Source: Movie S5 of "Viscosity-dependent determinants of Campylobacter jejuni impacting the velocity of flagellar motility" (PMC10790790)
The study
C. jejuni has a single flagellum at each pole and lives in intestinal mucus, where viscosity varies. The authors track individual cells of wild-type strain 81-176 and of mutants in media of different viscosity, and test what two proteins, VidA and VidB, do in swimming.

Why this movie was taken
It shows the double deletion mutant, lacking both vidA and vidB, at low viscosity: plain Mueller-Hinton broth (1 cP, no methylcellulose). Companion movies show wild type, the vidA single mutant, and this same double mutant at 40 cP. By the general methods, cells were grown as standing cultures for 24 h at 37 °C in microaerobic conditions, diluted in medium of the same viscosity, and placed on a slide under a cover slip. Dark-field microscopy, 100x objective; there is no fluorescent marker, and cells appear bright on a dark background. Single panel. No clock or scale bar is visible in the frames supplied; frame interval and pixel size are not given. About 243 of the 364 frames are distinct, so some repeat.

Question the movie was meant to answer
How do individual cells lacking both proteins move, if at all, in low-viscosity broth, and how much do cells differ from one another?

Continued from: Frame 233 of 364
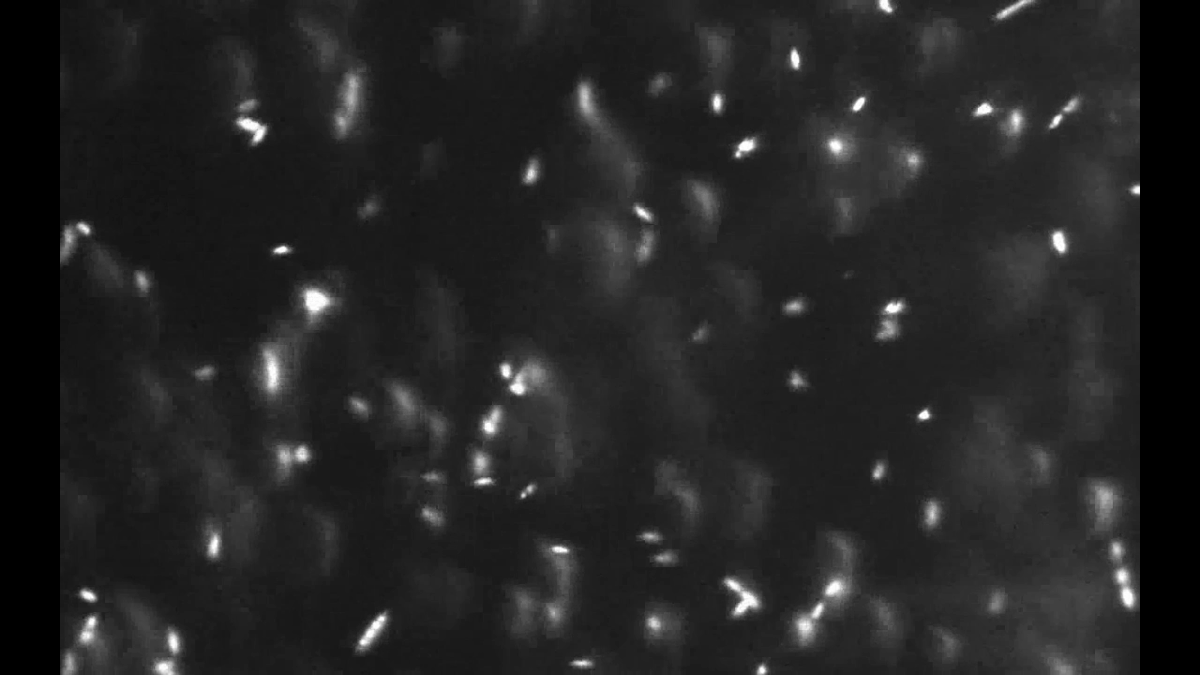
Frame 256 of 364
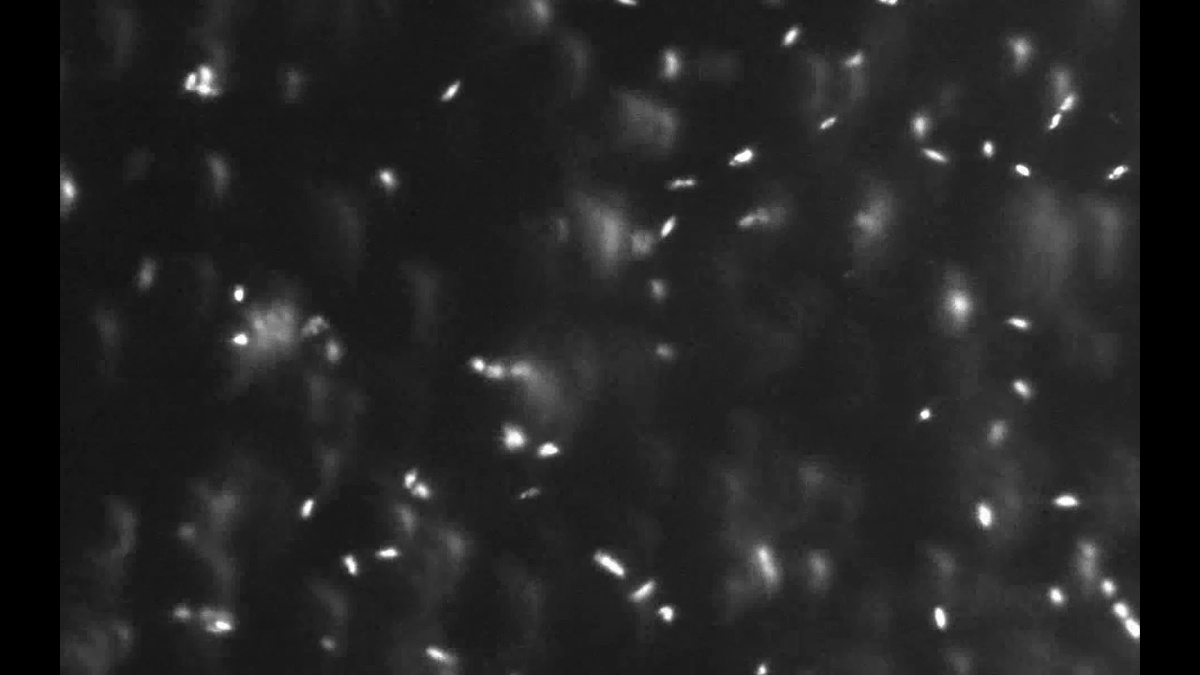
Motor thrust and surface attachment look separable here, and neither depends simply on cell length. Below centre, a two-part mutant body comes into focus and swims down and rightward for about six of its lengths, crossing a small cell that stays in place. That cell returns to view at the same spot with only a changed tilt, so it is probably held to the glass. A single short rod runs left beneath it almost as fast, while another to the left travels right at about a quarter of the pace.

Near the centre, an elongated body turns to nearly horizontal, then hardly travels. Its inner end fades into haze, so it probably slopes through the fluid, held by an unseen attachment or driven by opposed polar thrust.

The attached body at far right keeps its lower end fixed while its axis steepens and then tilts partly back, so its hold has not slipped. A separate three-part body near the lower right edge glides downward by over half its length. The bent body at upper left completes about one more counterclockwise turn and then moves up-left while reorienting, so its spinning did not depend on a permanent tether. A newly arrived short rod stops just below the attached body and stays there.

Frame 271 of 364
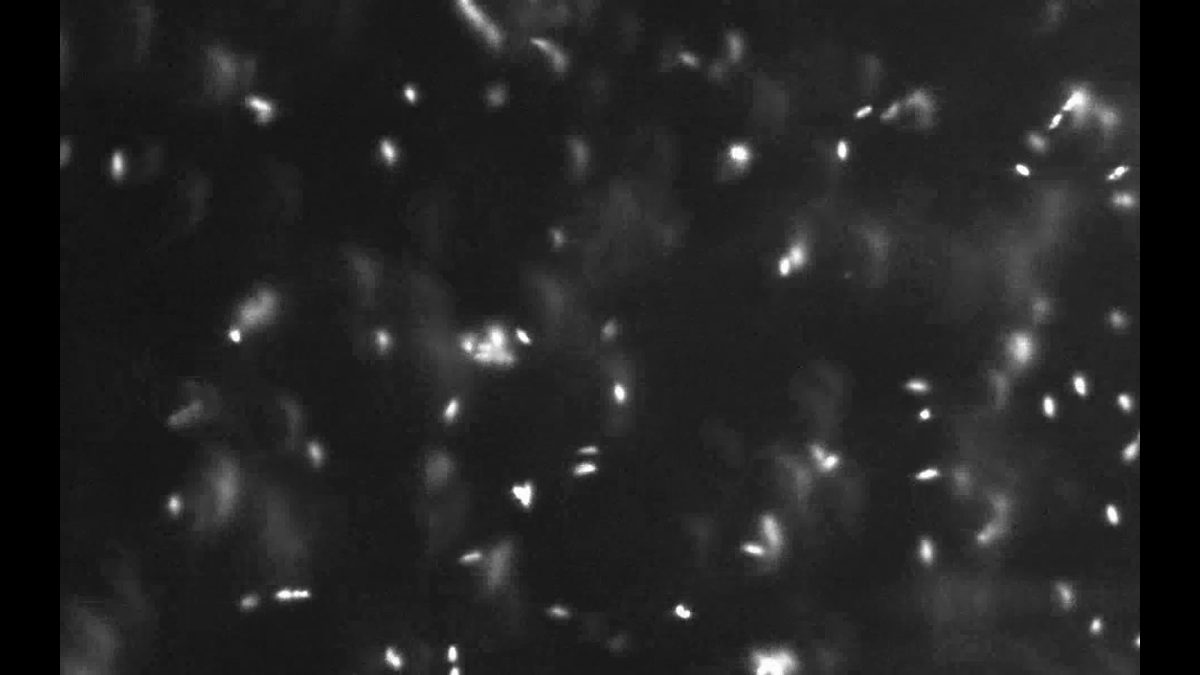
Thrust and heading remain individual properties of the double-mutant cells. Left of centre, one short rod swims toward the top for about five body lengths, another travels right for about four, and a compact cell near them only slips slowly downward. At right, the compact spot and two short rods above it keep their places, so these divergent paths are not drift.

A three-part body at lower left advances right by nearly two of its lengths. A short cell follows, but the gap widens, so the two are not rigidly linked.

Below centre, a rod swims down into the small, probably attached cell and remains there. Physical capture is possible, but overlap in depth or a brief pause would look similar. The elongated body near the centre also stays local, condensing into a bright cluster; it may be tilting or overlapping arriving cells.

A long cell slowly enters across the upper edge. It could be the earlier one returning, but without its intervening path this is not evidence of reversal.

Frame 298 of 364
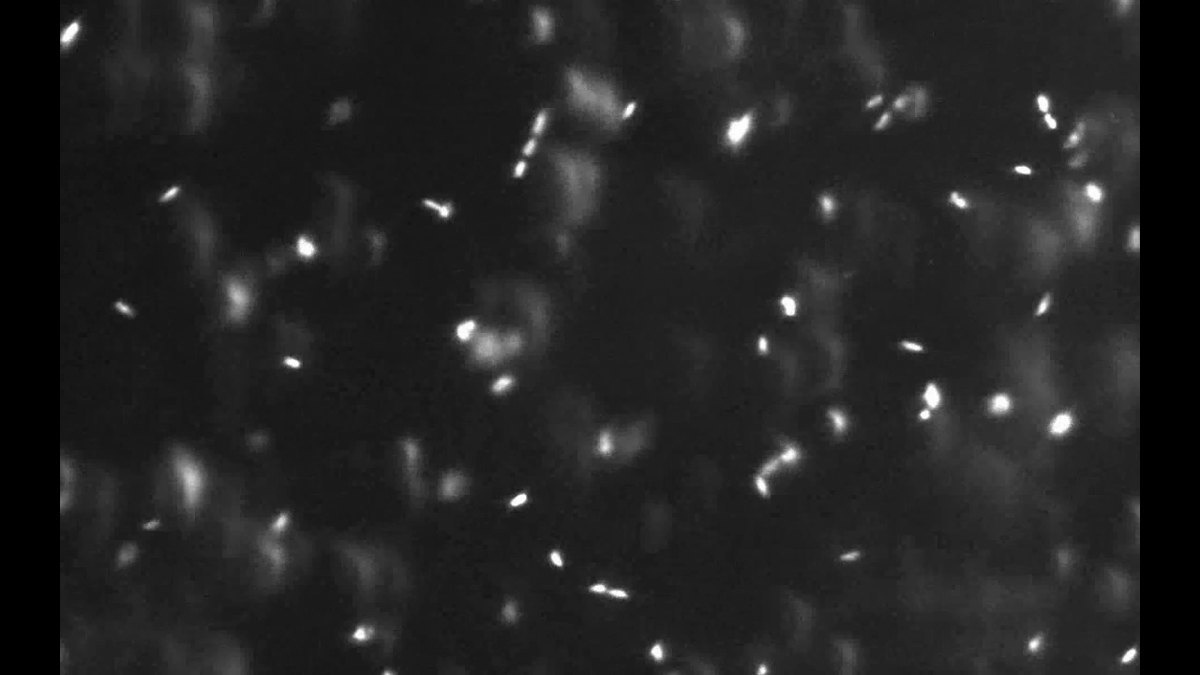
The linked double-mutant cells keep sustained thrust but follow curved paths. One two-part body enters from the lower edge, climbs, then bends smoothly clockwise until it heads right, covering about four of its lengths. The three-part body at lower left also curves clockwise and heads down. Counter-rotation near glass could explain both, although opposite turns elsewhere mean body bend or uneven polar thrust may matter too.

Below centre, several rods crowd around the small stationary cell, then leave it alone in the same place. An elongated one departs toward the upper right, so the capture I considered was at most a brief encounter. The body near the centre stays local, opening into a hook before blurring, which favours a long bent body visited by passing swimmers.

At upper right, a two-part body pivots counterclockwise by about 70 degrees without travelling, probably tethered. Near the top, the long body bends and a three-part row emerges down-left: either its flexible leading end or a separate overlapping chain.

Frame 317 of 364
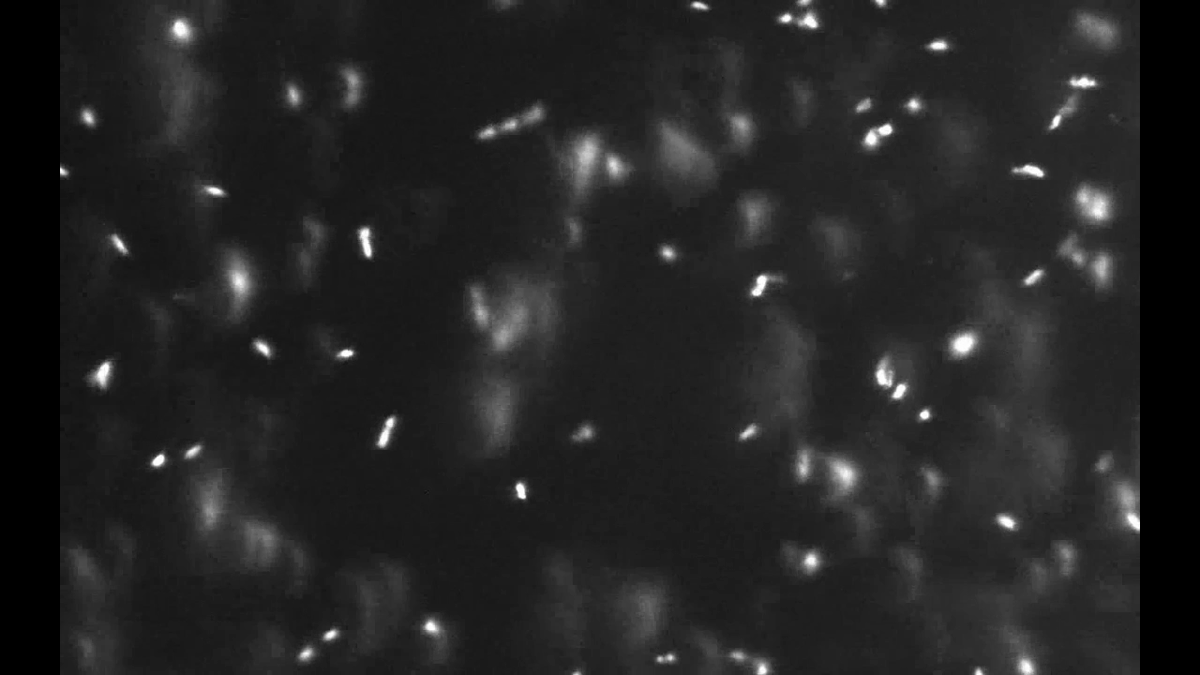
Linked double-mutant cells keep swimming, and their curvature now looks specific to each body. The two-part body near the lower edge advances about four of its lengths and keeps bending clockwise, from rightward to down-right, while one at upper left covers about three lengths and turns counterclockwise, from leftward to downward. A common flow or a single nearby surface would not explain both; body bend or unequal polar thrust is more likely, although the two could lie near opposite glass faces.

At right, a short rod curves in toward a stationary one and meets it end to end; a single bent, flexing outline then stays at that spot. The swimmer probably stuck there, at least briefly, though overlap in depth is possible. Some of my two-part bodies may therefore be encounters rather than unseparated daughters.

The compact spot remains fixed, and the small cell below centre only tilts steeper. Near the spot, a hooked body reorients with little travel as another rod swims up to it.

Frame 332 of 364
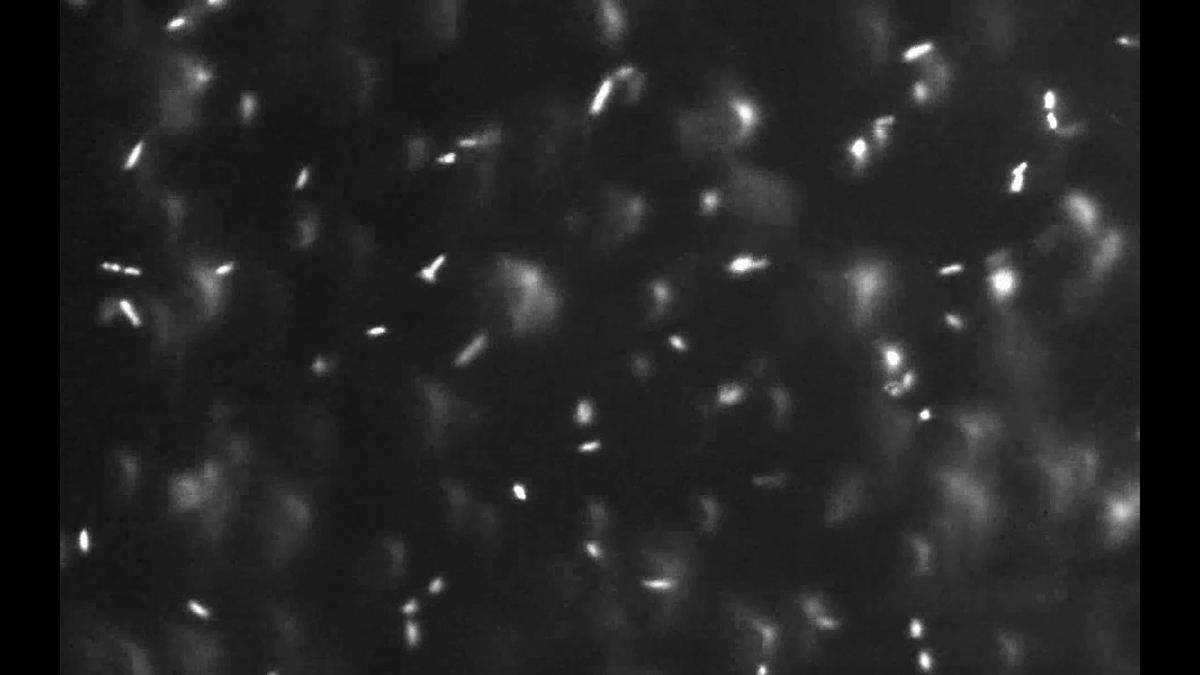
The mutants' motors deliver different amounts of net propulsion even among single short cells. Right of centre, one short rod swims steadily left for about seven body lengths, while another nearer the right edge also heads left but covers only about half that distance. Two elongated bodies left of centre fall in between: one holds a straight up-right course for about three of its lengths, while the other turns smoothly counterclockwise from downward to rightward to slightly upward. The compact spot and the small cell below centre stay fixed, so shared flow does not explain these paths.

At upper right, the two-part body formed when a swimmer met a stationary rod now rotates clockwise about a fixed point, through more than one full turn at roughly one turn per 12 frames. The stationary rod had not turned before the swimmer joined it, and slow Brownian pivoting would not keep one sense, so motor torque on a tethered body, probably supplied by the newcomer, is the best explanation. The hooked body beside the compact spot also stays local, condensing and reopening, probably as it tilts or flexes. I see no clear reversal along these tracks.

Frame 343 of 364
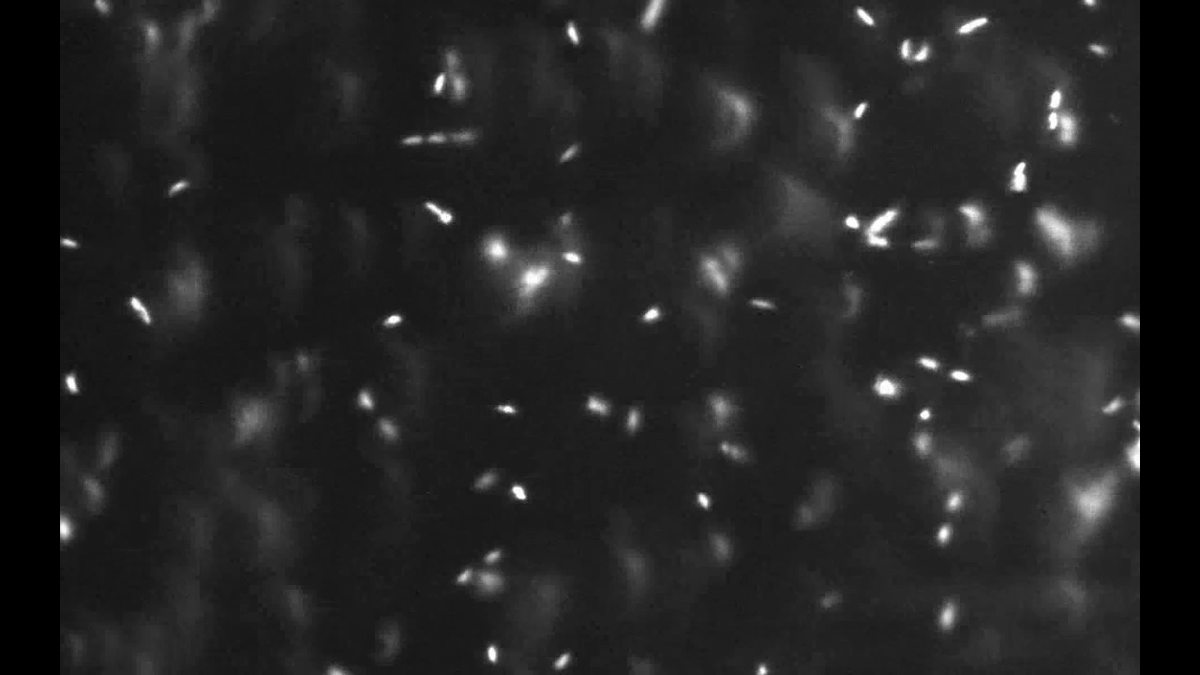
The spinning body at upper right now gives the clearest evidence of motor torque without travel. The two-part mutant keeps its place while its axis turns clockwise through one full turn, at the same rate as before and in steps small enough to follow. Its centre orbits a fixed point, as expected of a cell tethered off-centre with an active flagellar motor. The two-part body just above it barely changes orientation, so it is probably held differently or is inactive; a hazy cell comes to overlap its lower half.

The hooked body beside the compact spot needs correcting: it included more than one cell or body. A two-part body levels out and leaves rightward, while the remainder stays behind as a bright cluster.

Below, a tandem pair swims toward the top for about two of its lengths with its spacing unchanged, so it is probably linked. Meanwhile a short rod moves left by about three lengths and meets an elongated body that has risen or sunk into focus. Their forked contact is too recent to call adhesion.

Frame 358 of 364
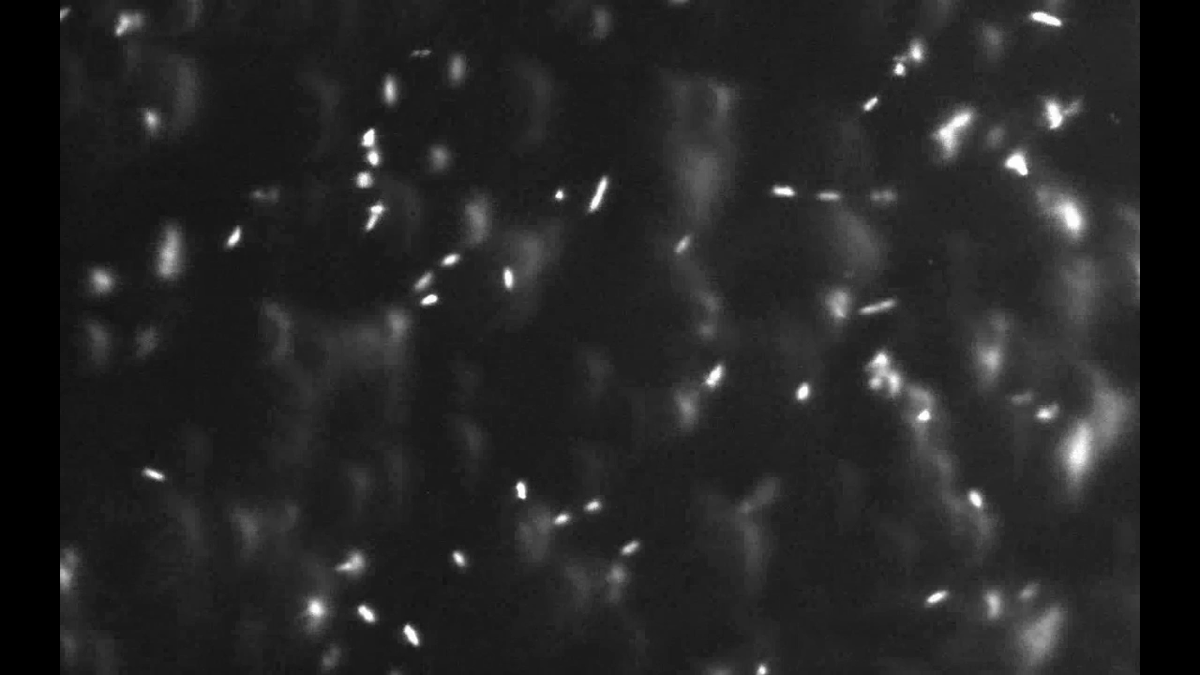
The forked contact was not lasting adhesion: thrust carries its arms apart in the double mutant. The lower arm proves to be the front of a three-part row, which glides left and slightly upward by about its own length with steady spacing, so it is probably linked. The upper arm leaves up and rightward and meets another body.

Below, an elongated body swims left for about three of its lengths while a linked pair moves right and down for nearly two, its rear cell fading at the end, probably by tilting. These opposite courses exclude shared flow.

At upper left, another three-part row moves left by about its length, turns counterclockwise to nearly vertical, then barely travels. Polar thrust may no longer be aligned, or it may have met the glass.

The spinning body at upper right keeps reorienting in place, supporting an active motor on a tethered cell. The spot near the linked pair and the small cell below centre remain fixed. I see no clear reversal.

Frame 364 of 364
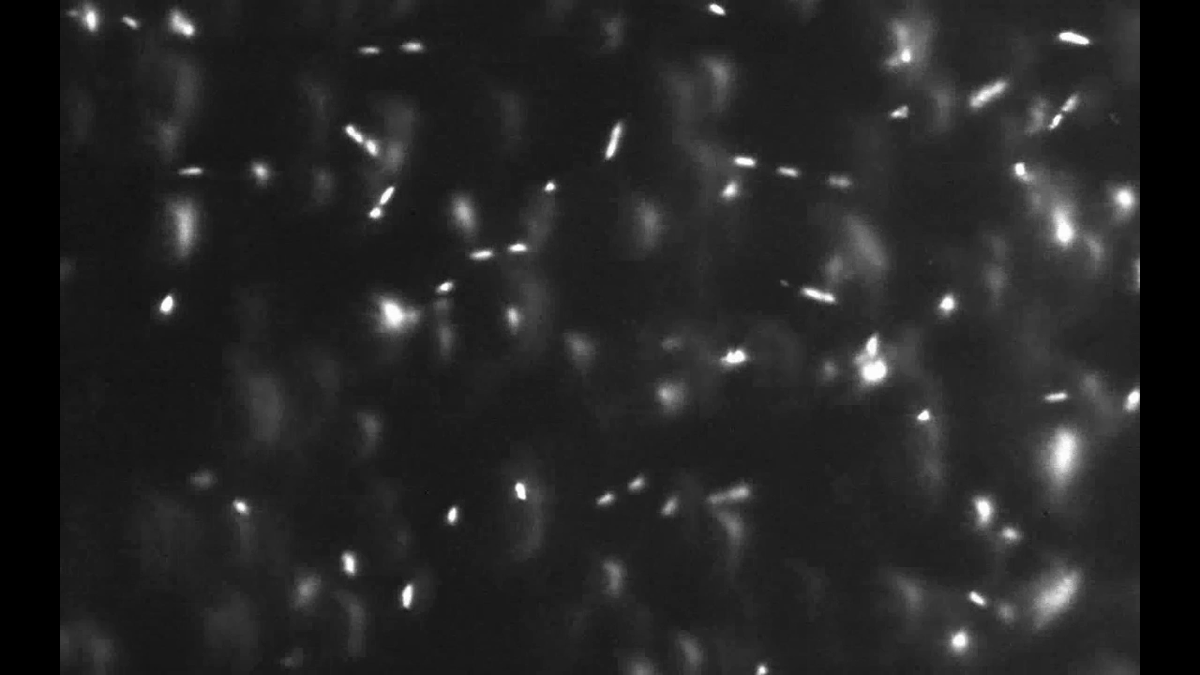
The double mutants are still swimming as the movie ends, so thrust at low load needs neither VidA nor VidB. Near the compact fixed spot, an elongated body brushes past a hazy cell, continues left for about one and a half of its lengths and bends clockwise, while the three-part row above it covers under half its length, keeping its spacing. Near the centre, a linked pair runs right and outpaces the short rod behind it, so those two are separate.

At upper left, the three-part row is no longer recognisable: two oblique two-part bodies remain, so it may have included overlapping cells. The spinning body at upper right shortens to a compact spot without leaving its place, so it probably tilted toward the viewer or lost one of its two rods. Just above it, the attached two-part body becomes distinct again as the cell that overlapped it fades out of focus.

Individuals thus range from steady swimmers to cells that turn on the spot and immobile cells. I saw no clear reversals, and only comparison with wild type can show whether the deletions alter speed or turning.

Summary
*Campylobacter jejuni* swims with a rotary motor and flagellum at each pole. In earlier work, the trailing filament pushes while the leading one wraps the helical body, and swapping these roles reverses the cell; in plain broth only about half the cells wrap, and both kinds swim equally fast (PMC7332011). Flagella are not resolved here, so motor activity must be inferred from body movement.

Cells lacking both VidA and VidB were swimming by frame 22, and some still were at frame 364. Neighbours took divergent paths, which excludes shared flow as the main cause. Short cells ran along straight or curved tracks. Others circled in place: two neighbours right of centre looped repeatedly for about 100 frames or more, one counterclockwise and one clockwise. A very long cell glided slowly (frames 43–82), apparently linked rows travelled with constant spacing (frames 61–121, 358–364), and a linked pair swept a half-circle (frames 82–118).

Other cells stayed local. A compact spot held its place throughout, a small cell below centre reoriented near one spot, and a two-part body at upper right pivoted around one fixed end for the whole movie, so all were probably attached. Near it, a rod that had sat still was joined by a swimmer at about frame 308; the joined body then turned clockwise about three times by frame 356, a sign of motor torque on a tethered body. I saw no clear reversals, though lost tracks could hide them. Every third frame repeats the one before and is followed by a larger step, so stop-and-go motion at that rhythm is not behaviour.

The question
The movie answers this partly. Many double-mutant cells swim in thin broth, so neither protein is essential for propulsion at low load: frames 22, 61, 121, 215, 332 and 364 show directed travel. Cells differ widely. In frame 332, one short rod covered about seven body lengths while another covered about half that, and other cells circled, pivoted or stayed fixed.

The companion films sharpen this. In the vidA single mutant at the same viscosity almost every cell keeps its place throughout (about 97% of tracked time nearly stationary, against about 15% here and 30% in the wild-type film). Losing VidB as well therefore goes with swimming instead of immobility, which suggests that VidB holds back motility at low viscosity when VidA is absent. This rests on one film per strain, and differences in sticking to glass could contribute.

The movie alone does not give absolute speeds, the true motile fraction, or reversal rates, because it lacks a time and length scale and cells leave focus. Immobile cells may be stuck to glass rather than defective.

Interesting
1. Elongated or multipart bodies recur (frames 43, 82, 233, 364). They could be unseparated daughters, undivided cells, bright helical turns or chance alignments. Similar long beaded bodies appear in the wild-type film, so they probably do not come from the deletions; old standing cultures are a possible cause. Membrane and DNA stains across strains of matched culture age would test this.

2. Two- and three-part bodies kept pace with short cells (frames 215, 233, 364), and tracked speeds of long and short bodies overlap over the whole movie, although the longest cell was slow. Slender-body drag and surviving outer-pole motors could explain this. Confidence is moderate, because depth and linkage are uncertain. Three-dimensional tracking of speed against length, with labelled flagella, would test it.

3. Turning sense belongs to the individual. Two neighbouring circlers, sharp at the same time, turned in opposite senses, linked bodies curved both ways (frames 298–317), and one row reversed its bend (frames 82–121). A single glass surface would not be expected to impose both senses; body bend, unequal polar thrust or off-centre tethers are more likely, but the cause is a guess. Tracking by height in deeper chambers, with flagella labelled, would separate surface effects from polar imbalance.

